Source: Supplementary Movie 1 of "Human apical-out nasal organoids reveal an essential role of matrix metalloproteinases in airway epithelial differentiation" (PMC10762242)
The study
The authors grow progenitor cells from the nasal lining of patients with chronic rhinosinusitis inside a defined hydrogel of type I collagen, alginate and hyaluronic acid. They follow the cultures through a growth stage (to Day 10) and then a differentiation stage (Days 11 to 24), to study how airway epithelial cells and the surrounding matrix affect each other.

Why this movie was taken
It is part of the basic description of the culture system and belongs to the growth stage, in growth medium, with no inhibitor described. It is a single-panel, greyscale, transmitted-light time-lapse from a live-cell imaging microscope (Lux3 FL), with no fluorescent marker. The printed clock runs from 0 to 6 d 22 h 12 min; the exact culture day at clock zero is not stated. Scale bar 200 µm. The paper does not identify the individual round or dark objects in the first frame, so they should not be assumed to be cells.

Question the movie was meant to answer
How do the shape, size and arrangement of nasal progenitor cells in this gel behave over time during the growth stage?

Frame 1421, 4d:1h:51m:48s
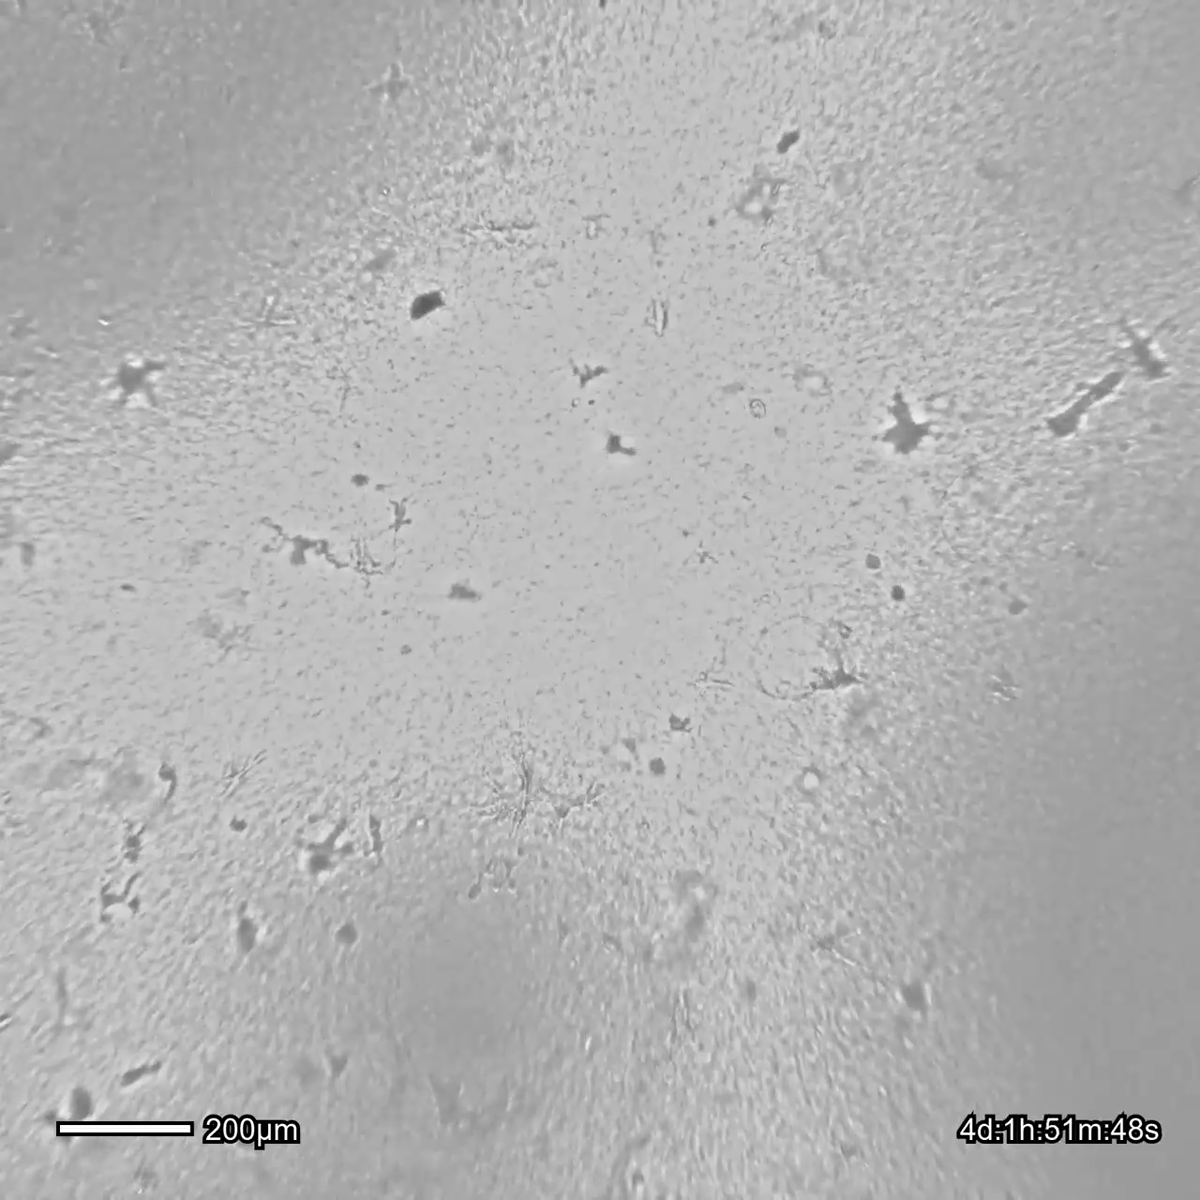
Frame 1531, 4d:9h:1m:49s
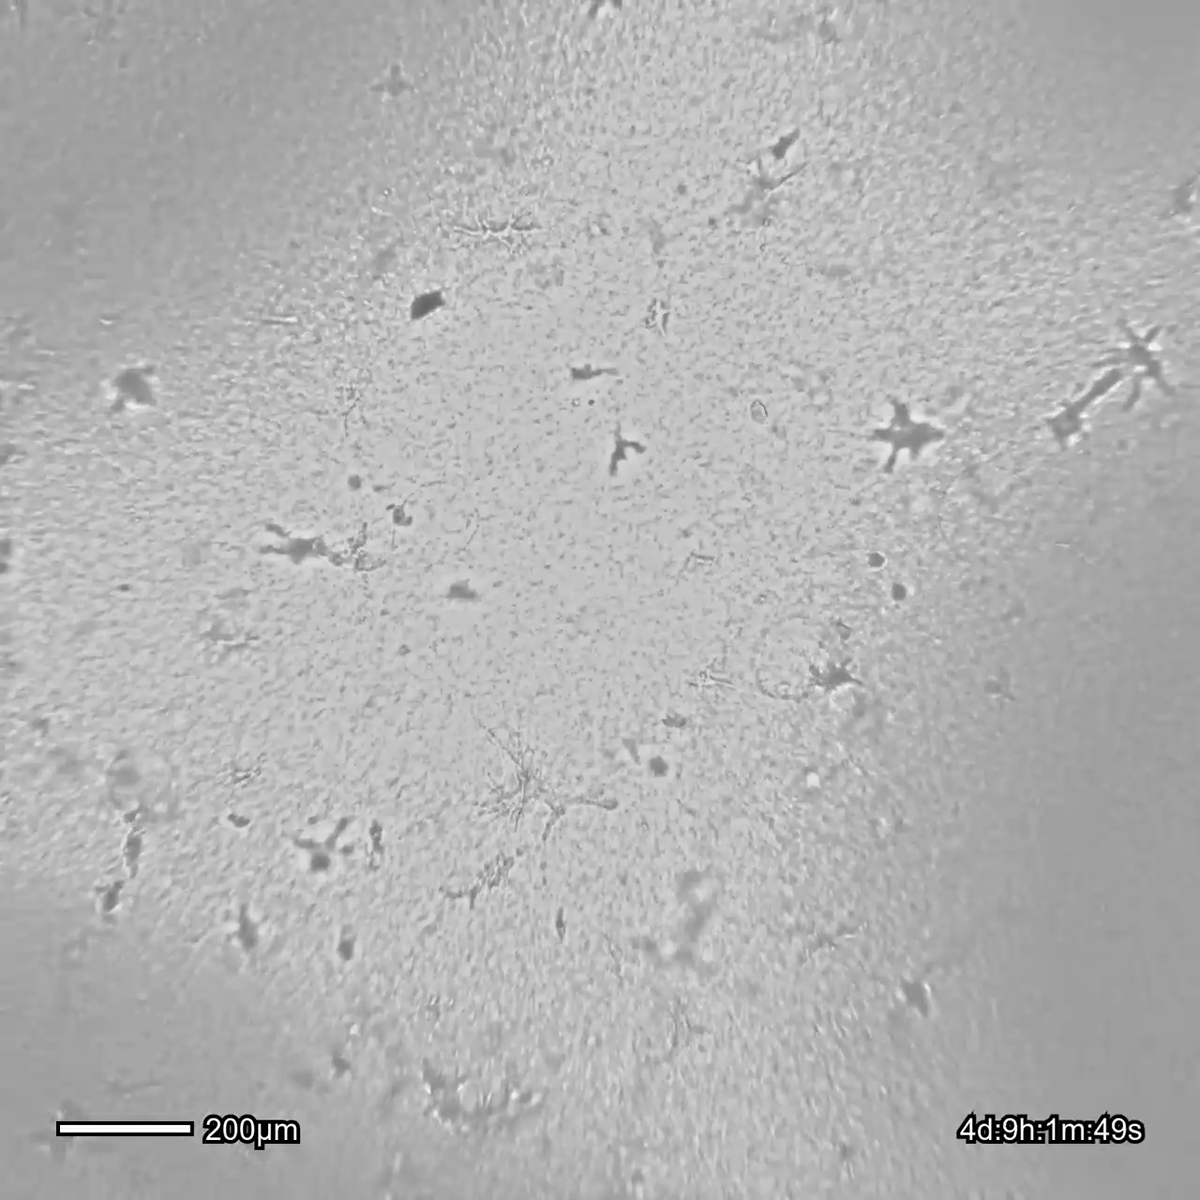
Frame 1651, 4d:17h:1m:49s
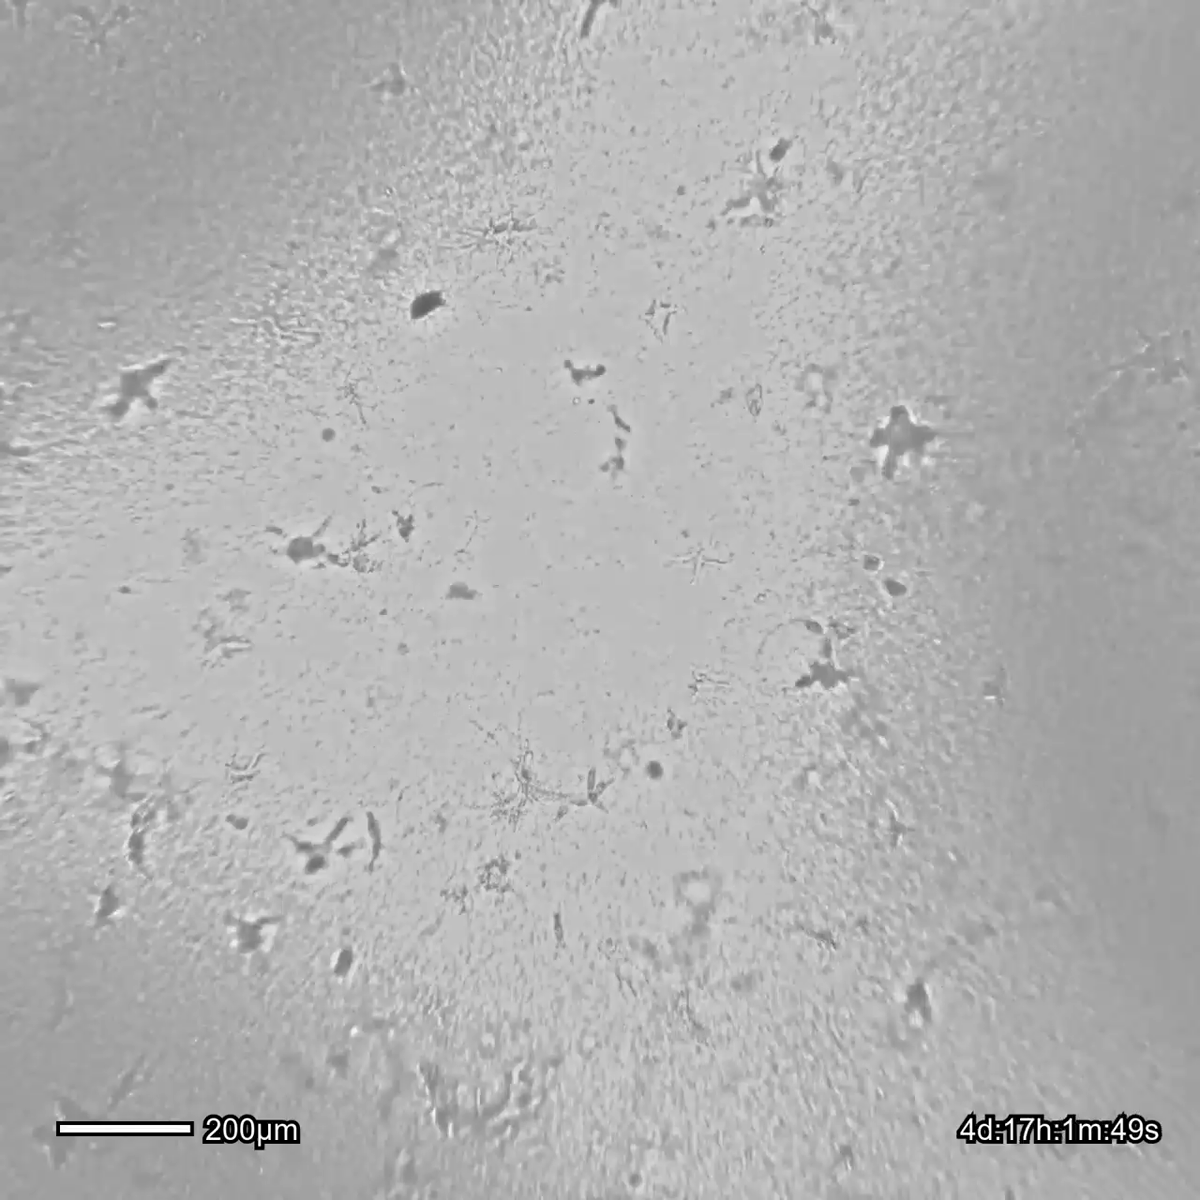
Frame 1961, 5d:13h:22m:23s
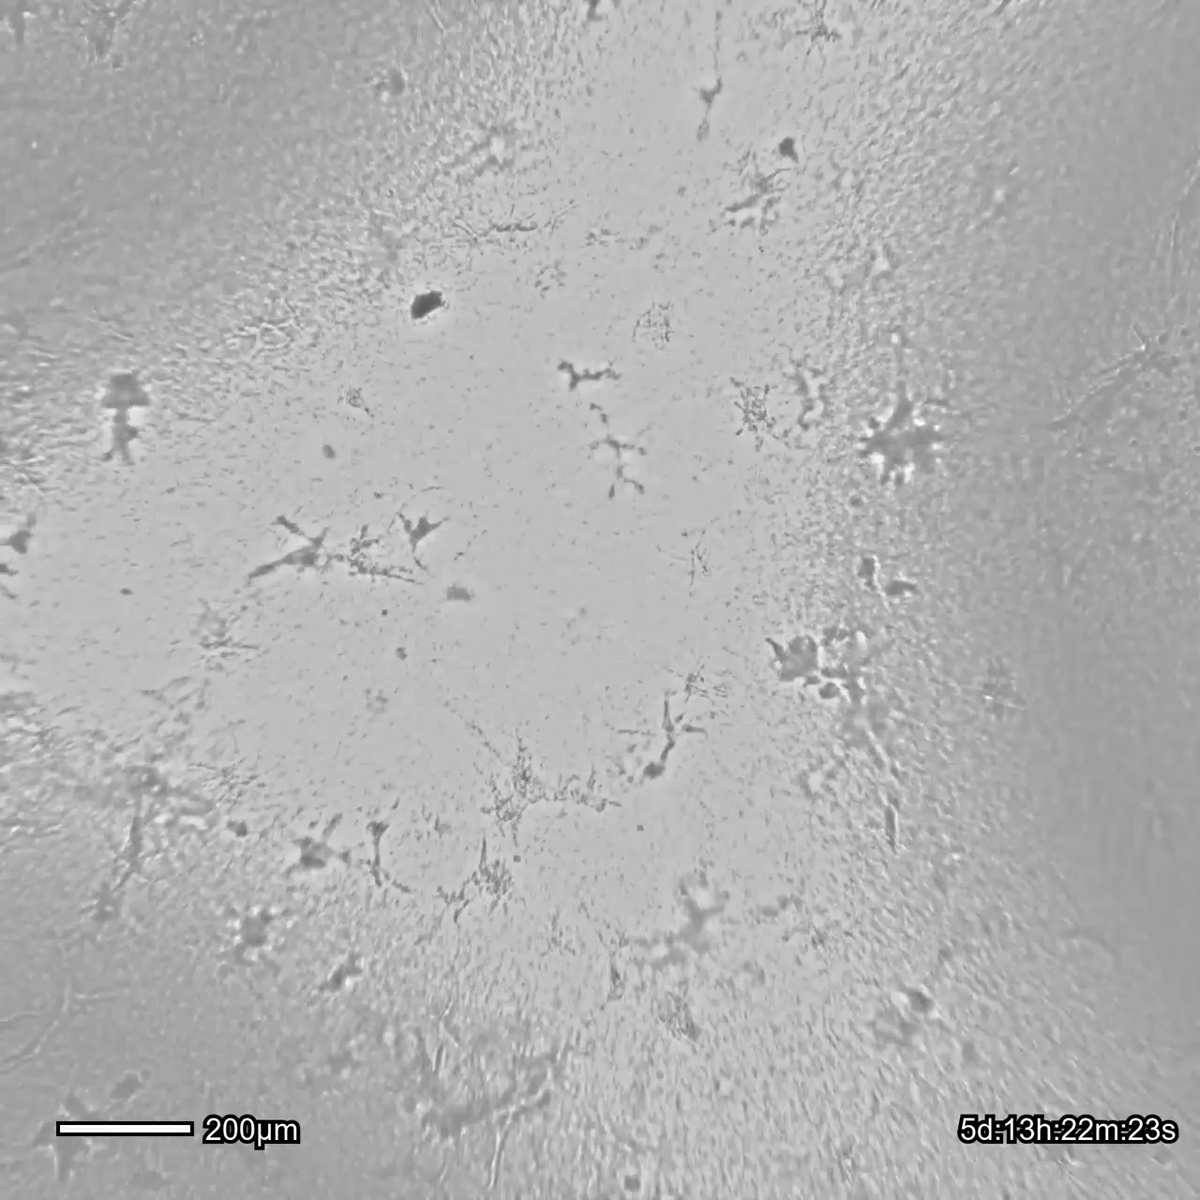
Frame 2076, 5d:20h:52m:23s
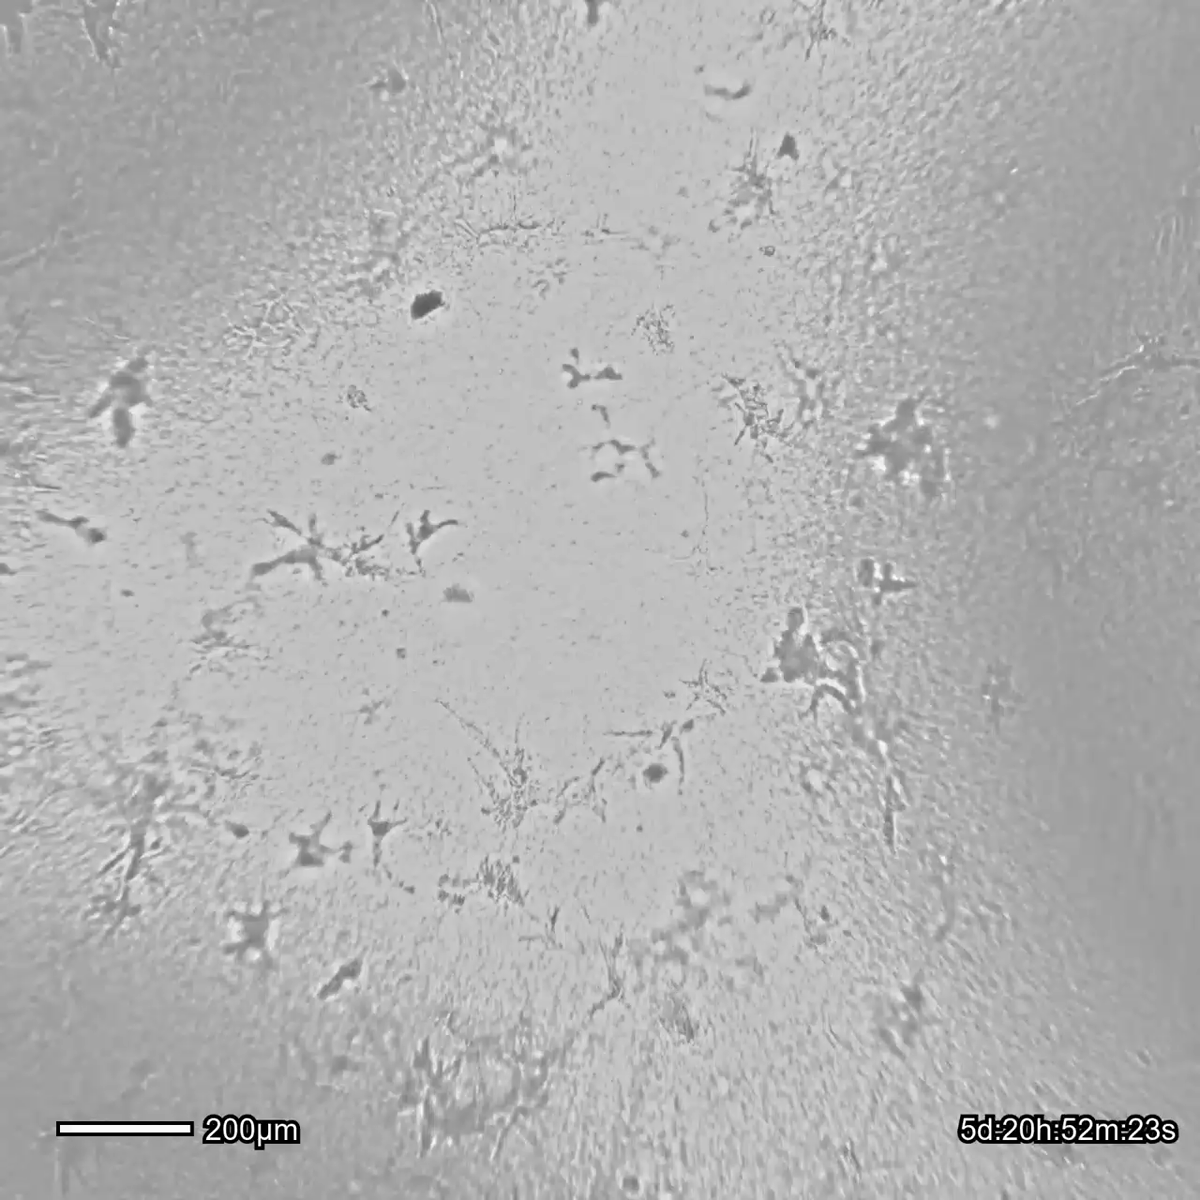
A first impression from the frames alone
A dissolved gas bubble's pocket is lined, then filled, then becomes the centre of an invasive-looking starburst. Frames: the pocket coincides with a first-day sphere that dissolved, after allowing for the early gel shift. A jagged cell sits at its base from 3d20h, a body lies along the wall at 4d14h, and bodies form a C-shaped lining with an open centre at 4d19h. A lobed mass fills it by about 5d4h, it compacts by 5d13h, and radial arms grow from 5d23h onward. The order wall-lining, infilling, compaction, sprouting is not described in the background. Established: epithelial cells respond to curved boundaries and can sprout from aggregates in collagen. Inference: an accidental cavity may give cells a free surface to crawl on and meet, making a ready-made space that they fill solid rather than keep as a lumen. The finest late spokes are partly exposed by refocusing after 6d16h.

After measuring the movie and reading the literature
Nose cells circle, then fill, old bubble holes
Gas bubbles that dissolved on the first day left round holes in the gel, and at 2 of 11 bubble sites nasal cells later crawled along the inside wall (in one hole a dark body went round about 2.3 times in the same direction in 12 hours), filled the hole and sent out radial arms.

What is not shown comes first. One field, without nuclear labels, depth or bubble-free gel, cannot tell whether a pocket causes a cell group to form, nor whether one cell made the laps described below. The sequence occurs at 2 of 11 bubble sites, and sustained lapping at 1 of 11.

Gas bubbles swelled early in the movie and dissolved within about nine hours; outgassing of the cold gel on warming is a likely reason. Faint rings stayed behind. After a shift in the first few frames the gel hardly moved, so events on day 4 can be matched to bubbles from day 0.

The reader's pocket is real. A ring about 130 µm wide sits where the bubble was, although its contrast alone often does not beat random sites. A dark body was already on its lower wall as the gas vanished. From 3d20h a jagged cell occupies that spot. From about 4d12h dark crescents run along the inside of the ring; cells then fill it, compact, and from about 5d21h send arms outward. Dark coverage rises from 0.10 to 0.51 while control discs stay low. The later fall and the finest spokes coincide with refocusing.

Two points change the story. First, the 'lining' is motion, not a layer: a body travels clockwise round most of the wall in about four hours, meets another arm, and both withdraw; later runs reverse. Net turning there is not beyond chance. Second, a pocket at the left shows clearer circulation. A crescent-shaped body completes two counter-clockwise laps of about five hours each (roughly 70 µm per hour), 834 degrees in 12 hours; the same tracker finds at most 255 degrees at 150 random places. I chose that window after seeing the laps, and the track is lost on a possible third. That pocket then fills and becomes a radial cluster.

The larger claim, that a pocket makes the group, is weak. Dark bodies were near both walls from early on. A compact star with arms grew outside any bubble. One rim cell neither circled nor filled its pocket. Coverage at bubble footprints exceeds chance early, but not at the last two times tested.

The paper's searched text, Fig. 1 and Supplementary Fig. 1 do not report pockets. The nearest opened paper shows pancreatic cancer cells lining, filling and invading from moulded 100 µm collagen cavities. What is left as new is one example of lapping before filling, by nasal cells in a bubble pocket. The next test is nuclear-labelled cells in moulded spherical pockets, imaged in 3D.

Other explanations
(1) Mass lies above or below the pocket and only overlaps in projection: about 10%. Against: motion follows the ring outline in two pockets. Untested in depth.

(2) Debris drifting in the pocket: about 5%. Against: elongated crescents, pauses at the base, trailing connection to a cell cluster.

(3) Not one cell lapping, but successive arms or cells leaving and rejoining the base: about 45% for pocket 2, and clearly part of pocket 1. The trace fades at 1386 and 1526-1536 and pauses at the base.

(4) Cluster growth and radial arms are ordinary and the pocket only sets where: about 75%. For: a compact star at (905,430), outside every bubble footprint, grows arms from 3d19h or earlier; late footprint enrichment not significant.

(5) Focus artefact: sudden appearance at 1316 and the finest spokes after 2371 are refocusing. Lapping and filling lie between those jumps.

(6) The moving cell is a carried-over 3T3 feeder fibroblast (feeders were used): about 10%; cannot be excluded without markers.

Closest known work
NEAREST, PMC12177931 (opened in passages): pancreatic cancer cells in 100 µm cylindrical collagen microcavities attach to the walls, the epithelial line makes a monolayer on the wall, fills the space, then invades, attributed to spatial confinement. Same: collagen pocket of similar size, wall attachment, filling, radial arms, so the reader's sequence is already known in kind. Different: moulded cavities with a chosen starting number (class of about 20 cells), 72 h; no passage on rotation found. Left as new: accidental bubble pockets, primary nasal progenitors, and a body lapping the wall before filling (1 pocket).

PMC6162274 (opened in passages): curvotaxis; cells settle in concave valleys, with a more complex pattern in epithelial colonies. Open wavy surface, no closed pocket.

PMC10039078 (abstract only): rotating spherical tissues; whole tissue turns.

PMC9943890 (abstract only): T84 epithelial colonies rotate; flat, multicellular.

PMC11753501 (abstract only): E. coli swim round circular cavity walls; physical analogue.

PMC9369316 (abstract only): bubble-templated gelatin scaffold, 100 and 160 µm bubbles.

PMC10762242: source, opened.

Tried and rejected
Automatic ring depth as proof of the pocket: often within random range, not relied on. Net rotation in pocket 1: below its shuffle null. Third lap in pocket 2 as a tracked result: track lost at 1526-1536, kept only as seen by eye. Late enrichment of cells at bubble sites: not significant. First angular segmentation: threshold too strict, returned nothing; replaced by a path tracker that finds the visible laps. Pocket shrinkage: fitted radii fall after 1591 because moving bodies dominate the fit. Pocket as required for radial arms: a star forms outside bubbles. Homing of distant cells: no need, dark bodies were at or near both walls early. Frozen frames: neighbouring sampled frames in the tracking window all differ.

